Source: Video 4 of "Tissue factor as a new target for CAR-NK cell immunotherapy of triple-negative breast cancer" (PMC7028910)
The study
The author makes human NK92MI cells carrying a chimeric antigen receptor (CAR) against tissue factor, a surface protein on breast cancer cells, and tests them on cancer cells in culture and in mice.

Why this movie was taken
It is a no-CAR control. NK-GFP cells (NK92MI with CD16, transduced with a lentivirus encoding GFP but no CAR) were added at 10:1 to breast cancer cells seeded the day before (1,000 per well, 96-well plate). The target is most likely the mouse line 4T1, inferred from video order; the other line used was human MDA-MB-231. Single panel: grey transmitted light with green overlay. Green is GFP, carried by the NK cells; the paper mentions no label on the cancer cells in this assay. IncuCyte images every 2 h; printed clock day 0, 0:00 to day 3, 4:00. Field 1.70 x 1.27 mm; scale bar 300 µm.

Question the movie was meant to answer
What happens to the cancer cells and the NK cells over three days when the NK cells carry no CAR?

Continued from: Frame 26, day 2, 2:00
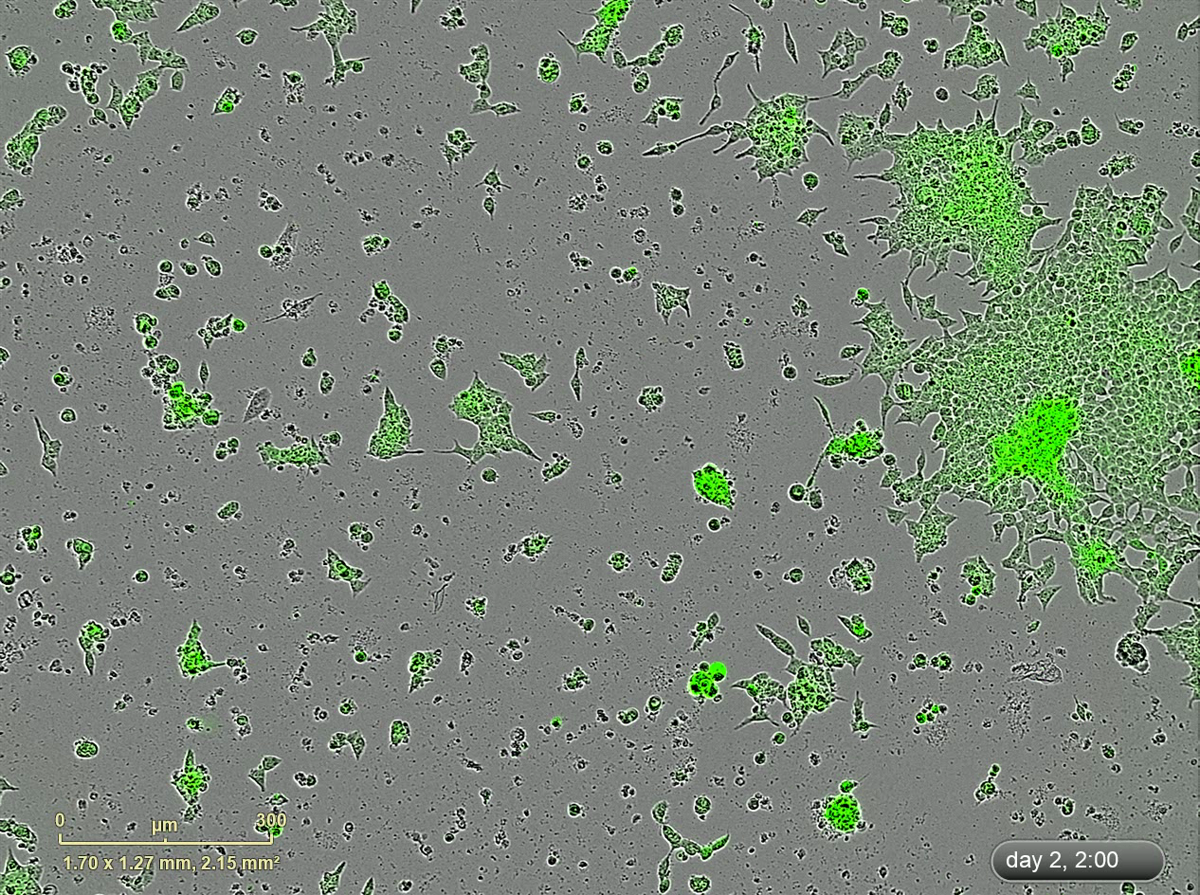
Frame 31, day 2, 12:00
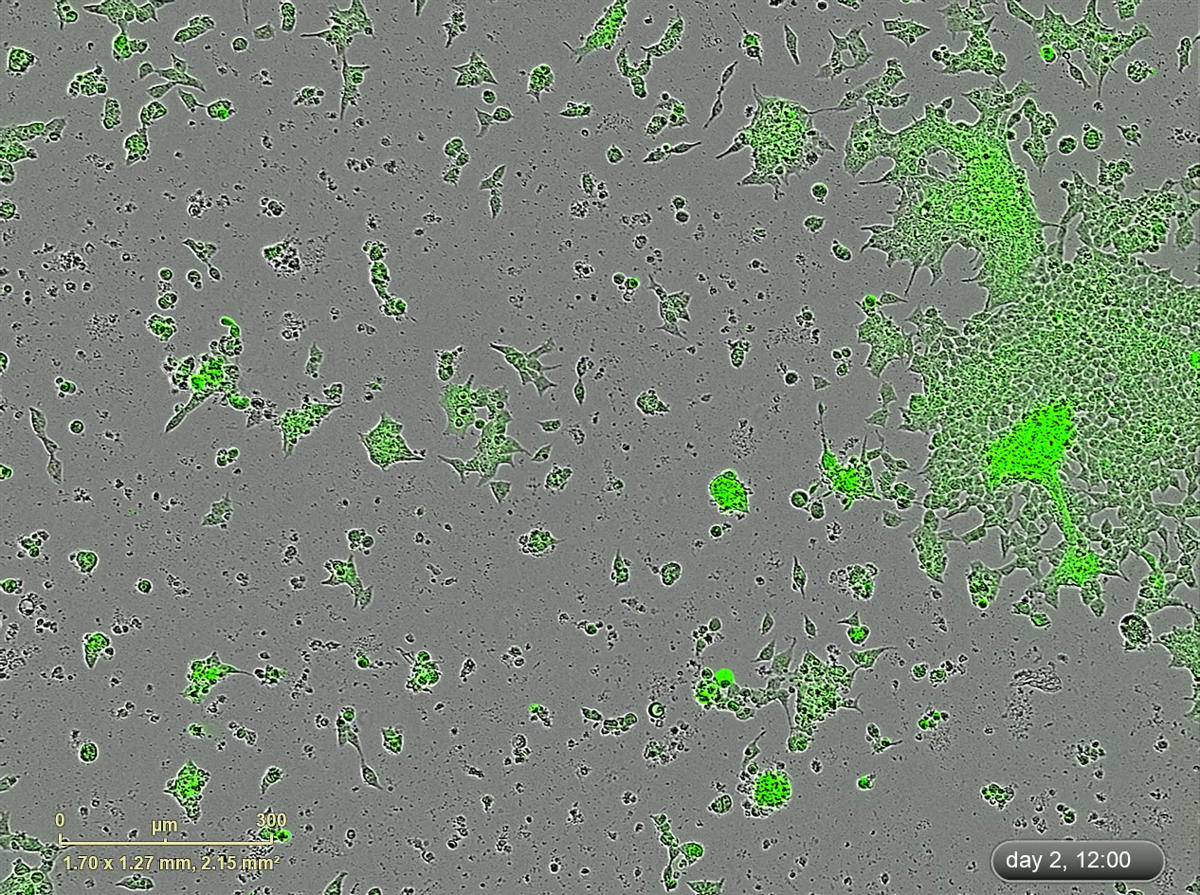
The adherent population now pulls inward at several places rather than spreading, which suggests that cell-cell adhesion and actomyosin tension are winning over grip on the plastic. The broad GFP-bright tail joining two islands in the packed layer narrows steadily into a cord roughly 85 µm long. Strongly labelled cells are probably holding on to one another while they are stretched. The large cluster deepens a bay along one edge and, from about 8:00, thins and opens internally into a hole about 50 µm wide. The spiky cluster beside it loses most of its long arms. The triangular GFP-positive patch also draws in the process it had extended.

The clearest tumour-cell loss is the flat, triangular, unlabelled cell. GFP-positive cells reach over it, it is still spread at 6:00, and by 12:00 only a heap of dark, rounded fragments remains beside a GFP-positive cell. Slow natural killing is plausible after well over a day of contact, but no molecular sign of it is reported here.

The packed layer persists without a breach or dying rim beside the bright island, arguing against rapid local killing if it is tumour. The bubbly mass keeps a similar size. One rounded GFP-bright cluster shifts roughly 85 µm within two hours and about 40 µm in the next two, then nearly stops; loose attachment and drift could explain this as well as crawling.

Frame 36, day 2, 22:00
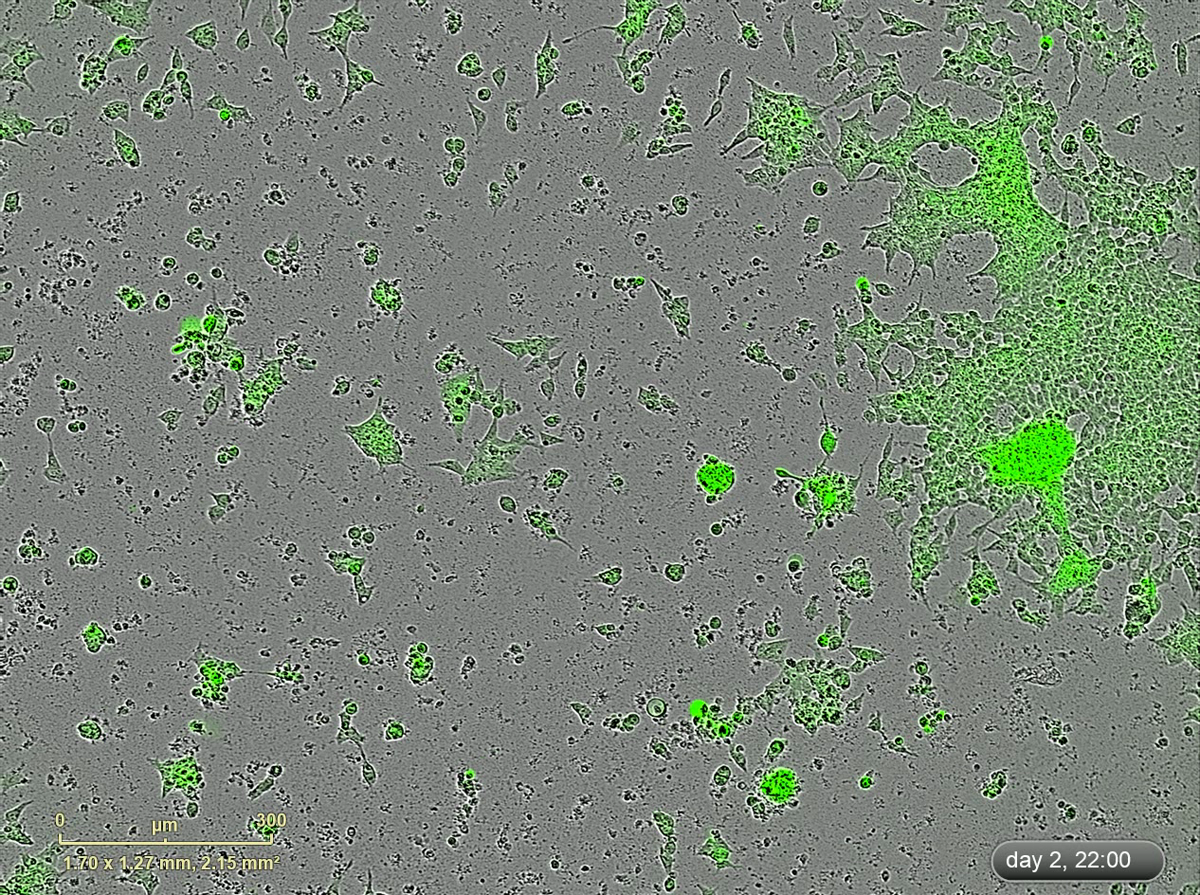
The packed layer still advances in places, while other parts of the adherent population rearrange under tension. A tongue of packed cells gains roughly 50–60 µm of open space near the bright island, partly by joining loose neighbours already there. No breach or dying rim appears, so if these are tumour cells, the NK cells are not containing them here. The hole inside the large cluster widens from about 50 to nearly 100 µm and gains a smooth rim, while an arm of cells reaches toward the spiky cluster, as expected if adhesive cells pull into cables.

Near the layer's edge, a GFP-bright spindle separates from a cluster along its process by 18:00, then stays close. This looks like one or a few cells polarising, although not hunting a visible target. Where the triangular unlabelled cell stood, dark fragments and GFP-positive cells remain, and no spread cell of its original shape returns. A rounded, bumpy GFP-positive patch farther away changes little in size, so it gives no clear sign of death.

From about 18:00, fine granular matter begins to cover the bare plastic, and by 22:00 it is conspicuous between the cells. It is too fine and widespread to be one dying patch; microbial growth is a likely cause, with fine debris an alternative. The culture's condition is therefore no longer a clean test of NK killing.

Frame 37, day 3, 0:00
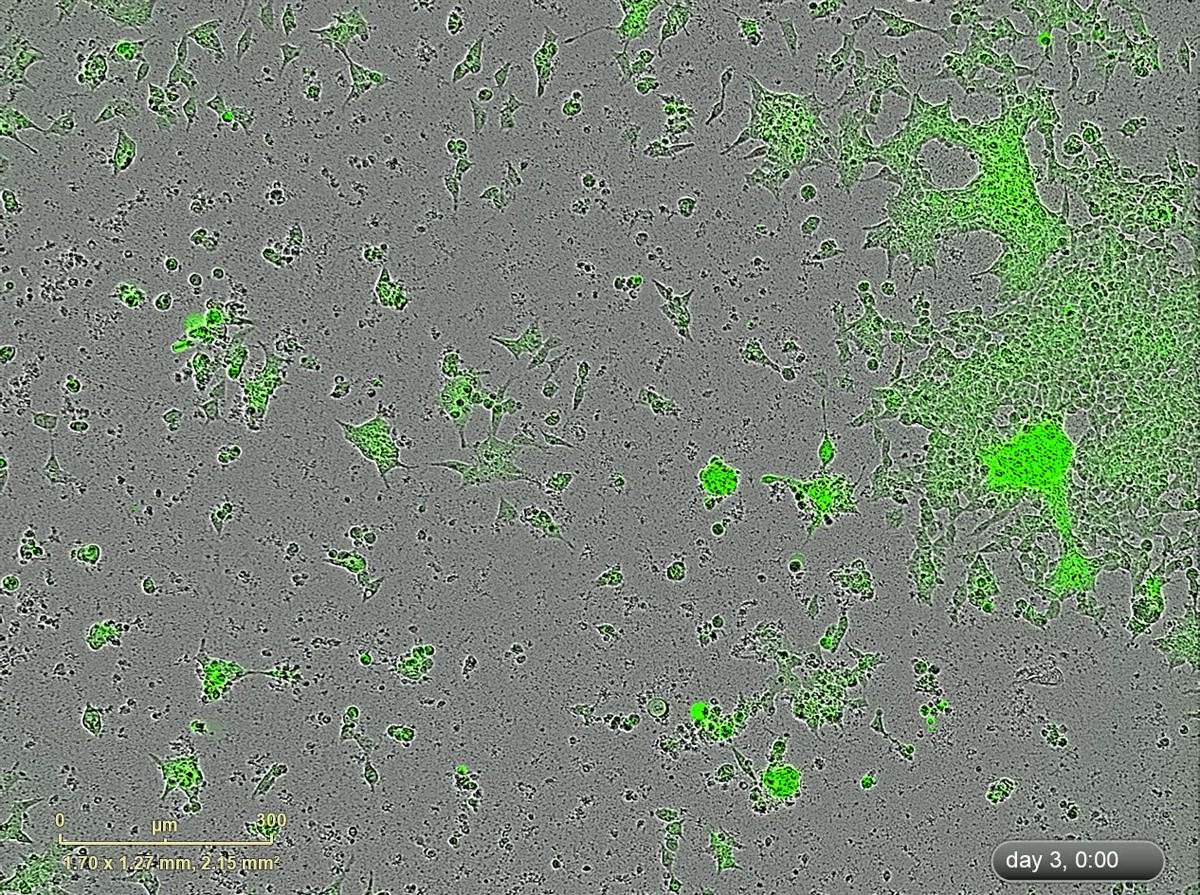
Over these two hours the adherent cells mostly hold their arrangement under tension. The large cluster keeps its hole close to 90 µm wide, with a smooth, rounded rim, as expected if contractile, tightly adhering cells balance the pull around it. The strongly GFP-positive island and its cord persist within the packed layer, again without a breach or ring of dying neighbours. The layer's tongue gains only about 20 µm, through a few loosely attached cells at its tip, suggesting crawling more than division.

Near that edge, the GFP-positive cluster lengthens its existing process by roughly 25 µm and extends another, probably through actin-driven protrusion. The bright spindle remains close, with its thin process still extended, so it is not leaving.

The fine granular cover on the bare plastic thickens further, inside the large cluster's hole as well as around scattered patches. Its spread across the whole field fits probable microbial growth better than local cell death. The bumpy GFP-positive patch looks grainier as this matter collects beside it, but it keeps its outline and neighbouring spread cells, so its death is not established.

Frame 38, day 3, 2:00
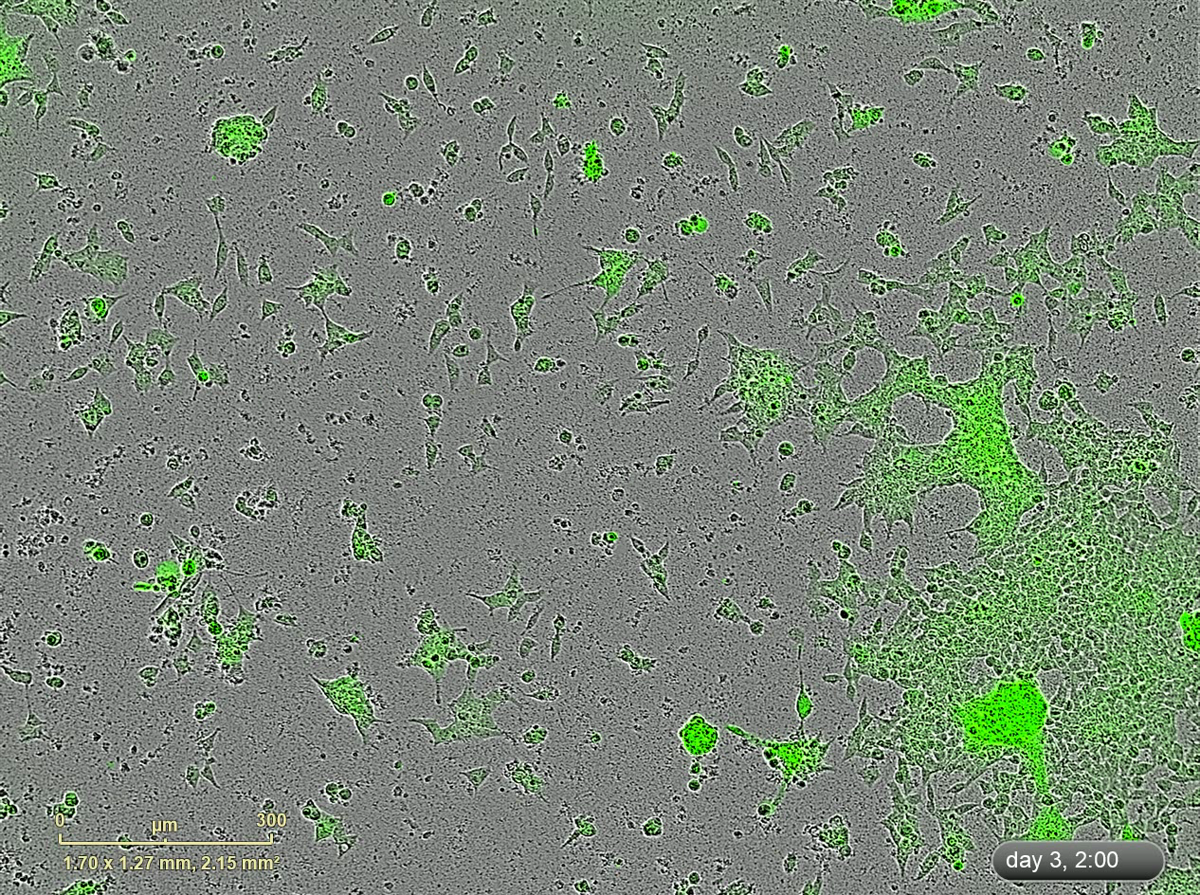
The adherent cells are close to steady over these two hours, while the granular cover on the bare plastic goes on thickening. The view has shifted about 360 µm along the well, so newly seen cells are not new arrivals, and the bumpy GFP-positive patch has left the field. Cells present in both views keep their arrangement: the large cluster's hole remains roughly 85–90 µm wide with a smooth rim, consistent with adhesion and contractility in balance. The layer's tongue gains little, so its earlier advance was not sustained at a visible rate.

The strongly GFP-positive island keeps its size and cord, and its packed neighbours again show no breach or dying rim. If they are tumour cells, prolonged contact is still not clearing them. The bright spindle stays beside its cluster, whose processes shift only slightly, supporting persistent attachment over departure.

The exposed area contains many separate, weakly labelled spindle-shaped cells and small spread patches. Some could be surviving tumour cells, but adherent GFP-positive cells look similar here, so their survival cannot settle whether natural killing occurred. Probable microbial growth would also make any late loss hard to credit to NK cells.

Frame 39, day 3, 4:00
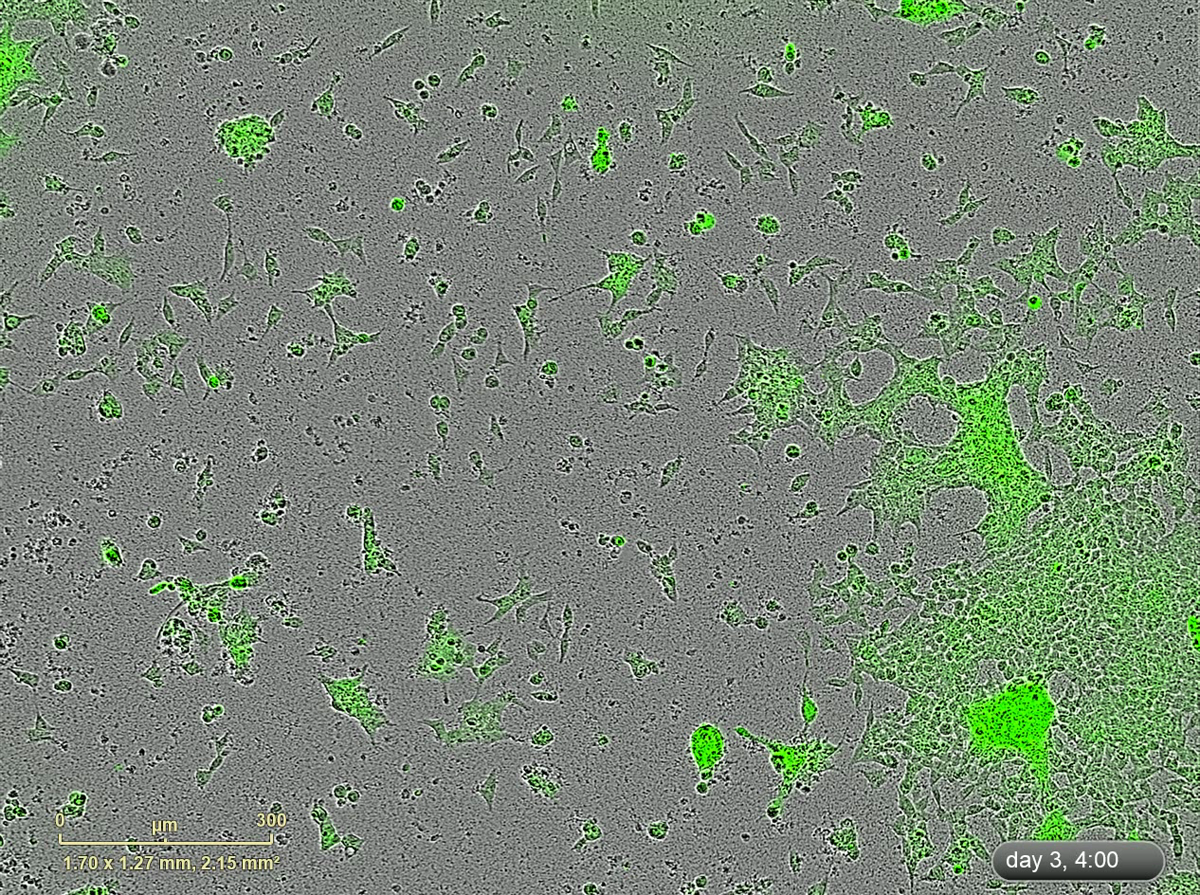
Over the last two hours the adherent population stays nearly in balance, with activity limited to small clusters. The round GFP-bright cluster outside the packed layer narrows and lengthens from about 55 to 63 µm, forming a teardrop that points at two small round cells beside it. Adhesion to these neighbours and tension could pull it out of round, but no target visibly dies there. Farther away, a compact GFP-positive clump opens into a strand with bright cells at both ends, roughly 120 µm apart, suggesting that cells crawl apart while staying linked. Fine granular matter still covers the bare plastic, probably from microbial growth.

The large cluster keeps its hole, the spindle keeps its process, and the packed layer still surrounds the strongly GFP-positive island without a breach or dying rim. The movie therefore ends with extensive adherent survival and no clear wave of contact killing. If the layer is tumour, NK cells without a CAR fail to clear it. Its identity is unresolved, however, and the few unlabelled flat cells that could be followed were lost after contact, so slow natural killing remains possible.

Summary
Without a CAR, NK92MI cells must rely on natural receptors: a touched tumour cell dies only if activating signals outweigh inhibitory ones. At the start, single and clustered GFP-positive cells greatly outnumber the few recognisable spread tumour cells, among much debris. Within six hours GFP-positive clusters fuse and flatten, probably through adhesion and actin-driven protrusion. By day 1, 2:00 the largest whole cluster is about 240 µm wide and meets a neighbouring sheet, while unlabelled granular patches grow to 55–60 µm; most fade by 8:00. The sheet packs into a weakly GFP-positive, cobblestone-like layer over 400 µm across. From about day 2, 8:00–12:00 contraction becomes more prominent: the large cluster opens an internal hole, nearly 100 µm wide by 22:00, while the layer pushes a tongue into open space. A few unlabelled flat cells touched by GFP-positive cells collapse one after another. From about day 2, 18:00 fine granular matter spreads over the bare plastic. At day 3, 4:00 extensive adherent cells remain, with no clear wave of killing.

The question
The movie answers only partly. The GFP-positive cells persist, cluster, spread and contract over three days, and from day 2, 0:00 no dying rim surrounds the strongly GFP-positive island. If the packed layer is tumour, NK cells without a CAR fail to clear it. However, tumour cells carry no label and weak GFP runs through the layer, so their survival cannot be counted. The unlabelled flat cells that could be followed in contact tell another story: two spindle-shaped cells break down by day 0, 14:00, one flat cell rounds up by 20:00 and later fragments, and a triangular one collapses between day 2, 6:00 and 12:00 after more than a day of contact. Slow natural killing is therefore plausible, but three or four cells, field shifts, probable microbial growth and the lack of a tumour-alone well prevent a firm conclusion.

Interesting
First, GFP-positive clusters become flat, epithelial-looking sheets. The same happens in Supplementary Video 2, whereas in Videos 1 and 3, presumably the CAR-NK wells by their order, clusters stay compact. The sheets may therefore follow the NK-GFP preparation rather than the tumour line. Adherent NK cells, packaging cells carried over from lentivirus production, or tumour cells carrying vector could explain them. I am confident of the spreading but unsure of identity. Staining for CD56 and a tumour- or species-specific marker, plus an NK-only well, would separate these.

Second, the strongly GFP-positive island keeps a sharp boundary inside the weakly labelled layer from day 2, 0:00 to the end. It may be a high-expressing clone, or a piled cluster that does not mix. The persistence is clear; the cause is uncertain. Confocal sections and multicolour lineage labels could tell.

Third, granular patches grow from small clumps on day 0–1, fade, and are followed by fine granules across the plastic from day 2, 18:00. Both waves also appear in Video 3, the first at the same hours, but not in Videos 1 and 2. Microbial growth in this pair of wells seems most likely; debris or cell fragments are alternatives. I am confident of the sequence, less so of the cause. DNA staining, plating of the medium and higher magnification would decide.

